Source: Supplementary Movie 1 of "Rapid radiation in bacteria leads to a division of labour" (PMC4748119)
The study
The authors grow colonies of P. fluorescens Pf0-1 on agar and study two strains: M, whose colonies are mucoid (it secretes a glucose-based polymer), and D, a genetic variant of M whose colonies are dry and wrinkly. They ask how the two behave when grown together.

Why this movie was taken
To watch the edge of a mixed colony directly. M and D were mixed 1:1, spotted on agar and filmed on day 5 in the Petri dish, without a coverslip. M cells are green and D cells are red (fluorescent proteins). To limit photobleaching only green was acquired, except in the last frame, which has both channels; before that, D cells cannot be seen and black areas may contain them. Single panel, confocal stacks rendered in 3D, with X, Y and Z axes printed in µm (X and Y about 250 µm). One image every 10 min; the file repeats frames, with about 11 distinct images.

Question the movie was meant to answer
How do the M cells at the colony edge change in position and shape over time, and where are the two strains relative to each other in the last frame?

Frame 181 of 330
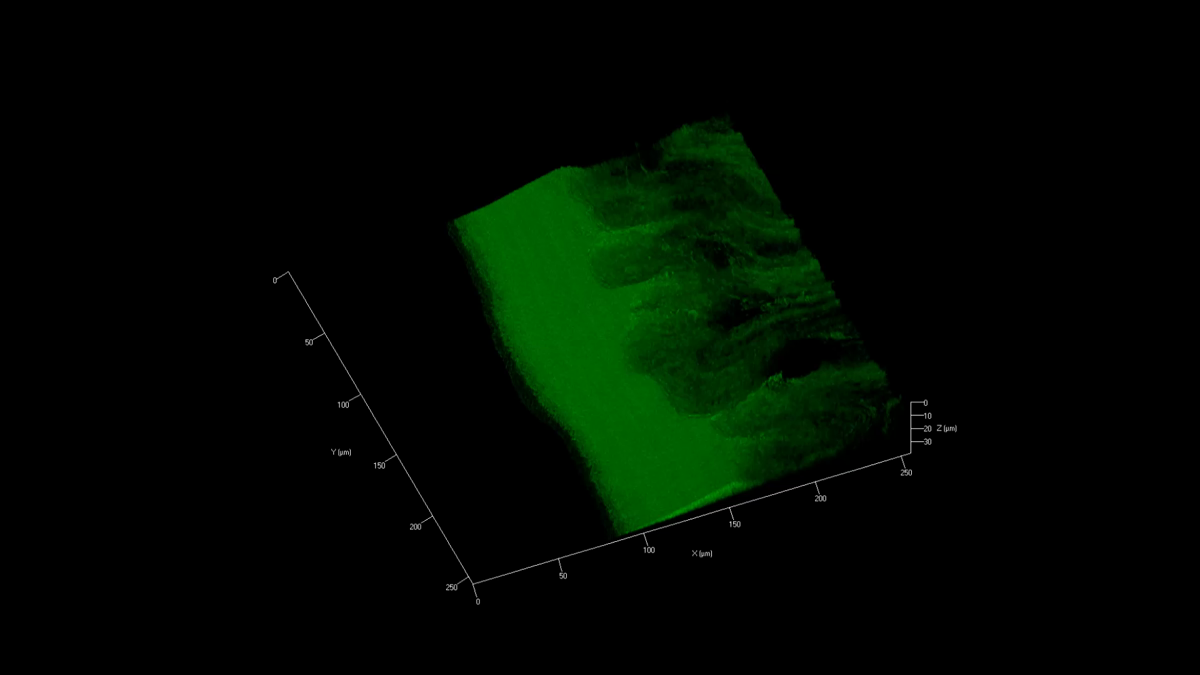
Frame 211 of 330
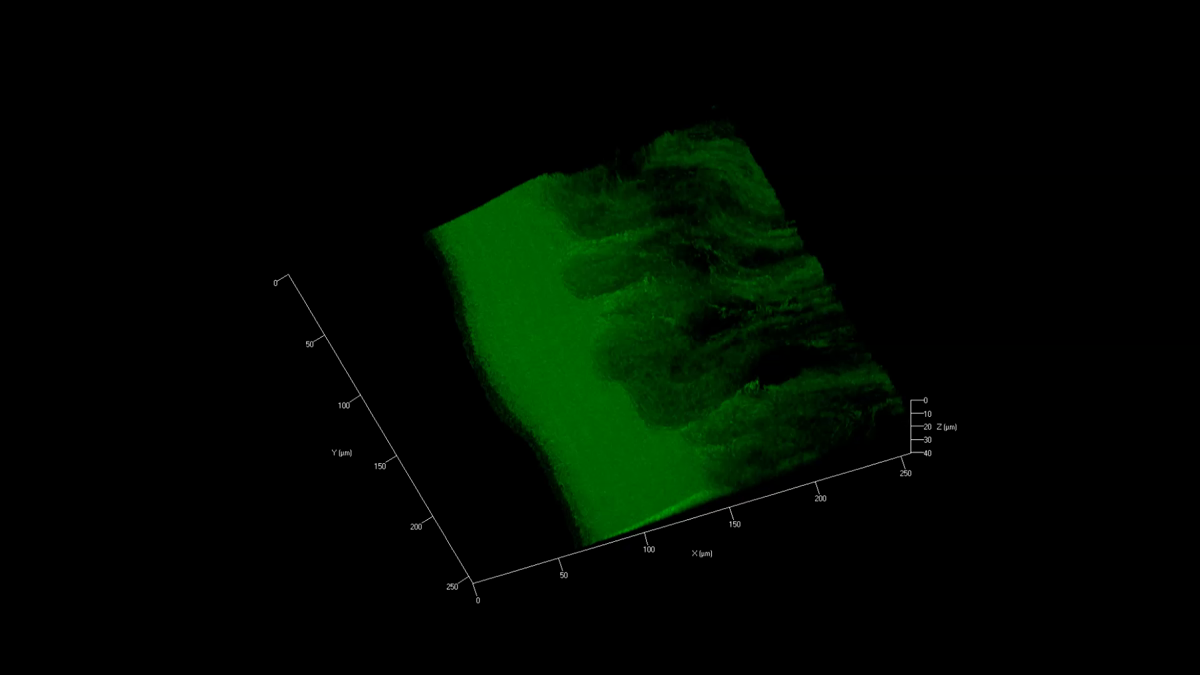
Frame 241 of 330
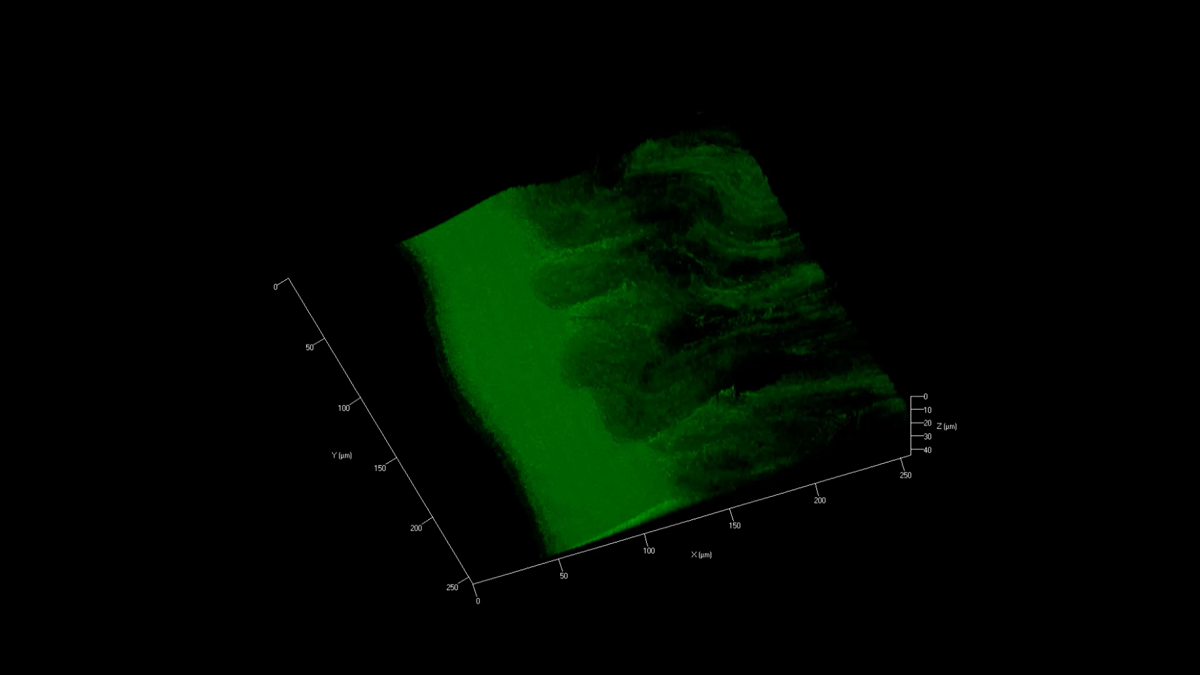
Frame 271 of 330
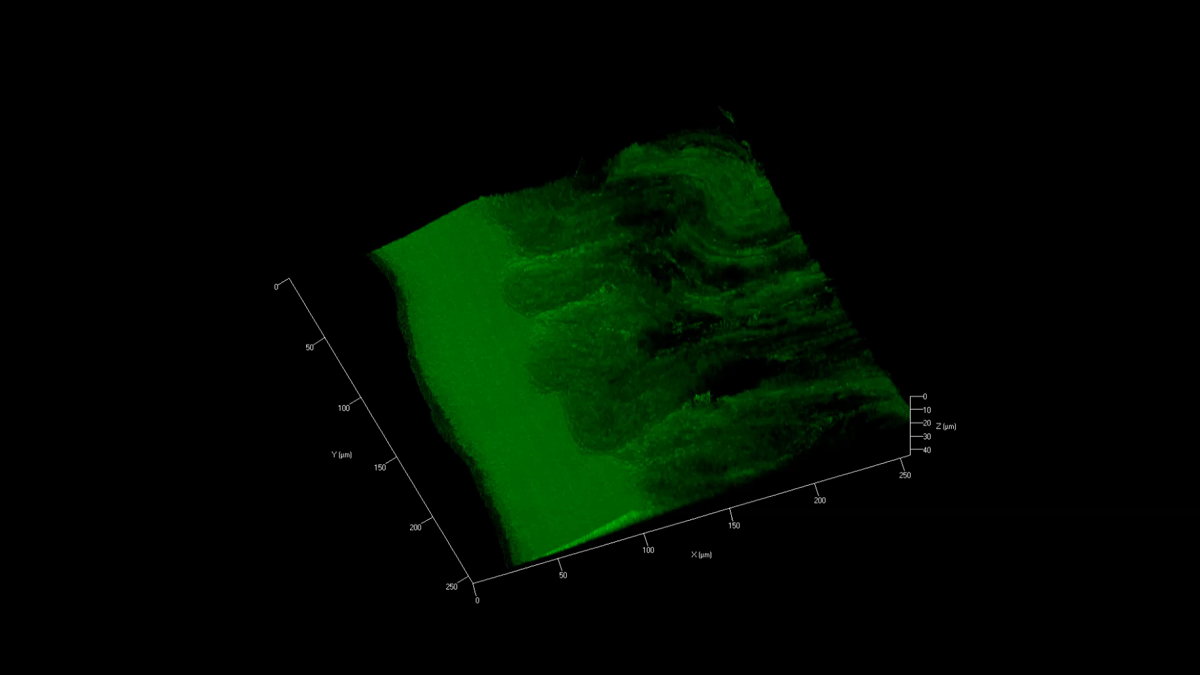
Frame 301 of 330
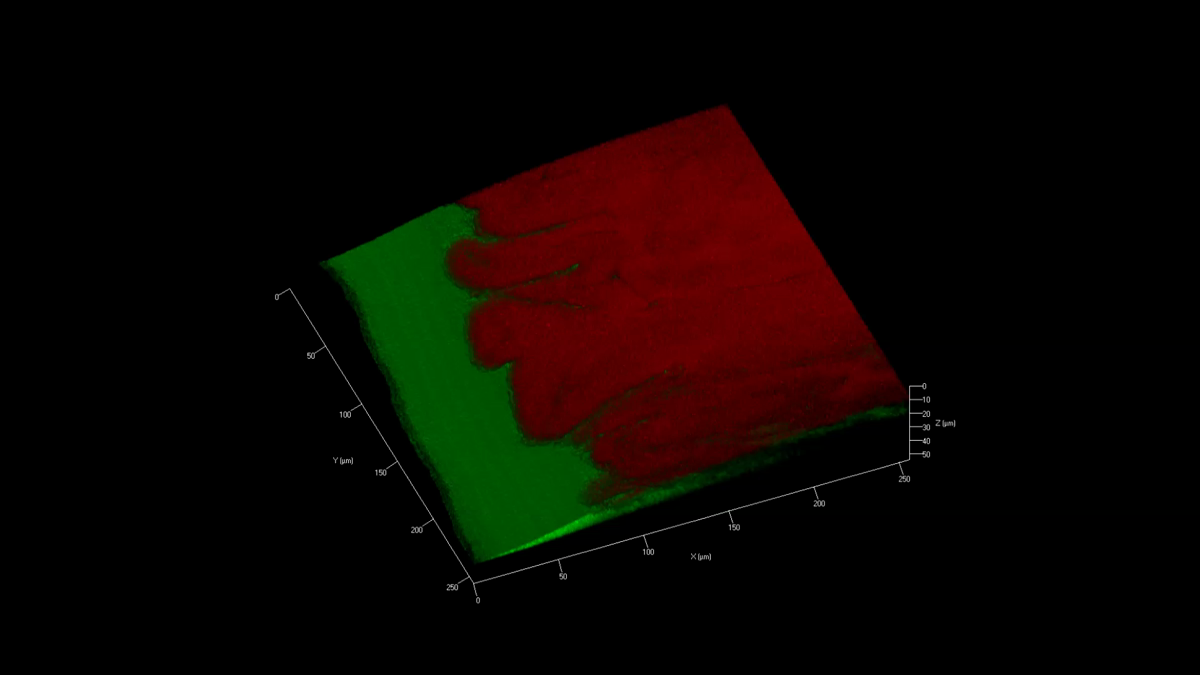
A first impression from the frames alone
A narrow band dim for both strains outlines the D lobes. In the only two-strain frame, D does not always meet bright M directly. A thin rim with little signal from either marker follows much of the lobe outline and the seams, and the notes do not discuss it. It could be a slip layer of polymer with few cells, a trench or contact line where the lobe overhangs the belt, a zone of starved or dim cells, or shading by the 3D rendering. A cell-poor polymer film would be important, because D could then slide past M with little drag and the two strains would stay unmixed. One frame cannot separate these options.

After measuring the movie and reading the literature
Dim outline between strains, probably a display effect
The dark outline between the two bacterial strains is a real dip in displayed brightness, but both strains' colours are present throughout it, and a 3D-drawing effect at a slanted contact could produce it without any empty slippery layer, although the raw data needed to prove this are not available.

The raw confocal slices that would settle this are not available, so the cause of the rim is inferred from one rendered image of one colony.

The mucoid strain (M) forms a belt at the colony front; the dry strain (D) advances into it as lobes. The first reader saw a thin dark outline around the lobes and asked whether it was a cell-poor polymer layer letting D slide past M.

A dim outline exists. Combined signal falls to 0.67 at the crossing, against about 0.96 in the belt and 0.85 in the lobes; 162 of 194 profiles dip below 0.7. But it is not empty: in 194 of 194 profiles both strains' colours are present in it, and the brighter one stays above 0.2, against zero background. All nine measured seam segments contain M signal. "Little signal from either marker" is therefore too strong.

Rendering could explain the dip. M visible inside the lobes at 0.50-0.65 of belt level ten minutes earlier drops to about 0.01 once red is drawn, so red hides green. A simulated gap-free contact with D sloping over M, seen at the movie's viewing angle, gives minima of 0.55-0.89 and a deeper rim on borders facing the viewer. The movie shows 0.70 of base and the same directional trend in all five border stretches. Fig. 3c,d, from other colonies, show M cells touching and mixing with D without a continuous dark band.

Several results go against this. The simulation works only if displayed colour scales with intensity; with constant colour there is no rim, and the software's mode is unknown. Simulated gaps of 1-3 µm, and shallow grooves, often match equally well. A simple linear fit prefers a 1.7 µm gap, though this is below the blur and assumes additive display. Fig. 3b, also an oblique rendering, shows no obvious rim. Absence of an M-free line in green-only frames does not exclude a shallow gap with M beneath.

Nothing supports polymer specifically. Dark lines also occur in the one panel where M lacks the polymer (by eye), and no polymer label or sliding measurement exists here. The nearest paper shows this polymer making cell-free space inside M patches, with a thin layer of M cells at the boundary, not a film at the contact.

I judge a display effect most likely (about 0.6), a groove possible (0.15) and a slip film unlikely (0.10). The movie cannot decide between them, and the biological weight is low.

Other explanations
Shallow groove or height step at the contact, about 0.15. For: no coverslip; view-dependent rim; simulated grooves of 1-4 µm give 0.61-0.86, also matching. Against: no height or reflection data.
Cell-poor polymer slip film, about 0.10. For: M polymer is required for spreading; linear gap fit; gaps of 1-3 µm are not excluded by depth. Against: both strains' signal in the rim; contact in Fig. 3c,d; dark lines and dark-edged D bands also in M*+D, which lacks the polymer (Fig. 4f; by eye, one panel).
Dim, starved or sparse cells at the border, about 0.06. For: D dims over about 10 px toward its edge. Against: a thinning wedge gives the same; no viability data.
Misregistration of separately acquired channels on a moving edge, about 0.03. Against: the leading face (0.72 of base) is no deeper than the flanks (0.65-0.69).
Video compression or other, about 0.06; the fall is seen in each channel and several pixels wide.

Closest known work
Nearest: PMC9578434 (passages opened). Same: Pf0-1 mucoid (rsmE) strain; confocal shows polymer-dependent space devoid of cells. Different: against wild type, not D; the space lies inside M patches and the boundary is a thin layer of M cells. Left as new: only the unproven idea of a cell-poor film at the M/D contact. PMC4748119 (source, opened): same border, rim not discussed. PMC9600634 (keyword search opened): M/D genetics, no border imaging returned. PMC3734068 (passages opened): peg biofilms, no such rim returned. The search for rendering dark edges found no matching paper.

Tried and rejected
Raw slices: not available. Profile fits with and without gap: the linear gap fit is best, against my reading; not taken as a width because red visibly occludes green. Synthetic blurred gaps: under linear mixing the sum falls with gap size, so the measure responds to a gap, but under oblique compositing it often does not, so the measure cannot exclude one. Constant-colour rendering simulation gave no rim, against my reading. Misregistration test by facing direction: negative. M-free line in green-only frames: none. Spearman p value in a check not used because neighbouring profiles are not independent; the sign was checked per stretch instead. Movie 2: no border in two channels.

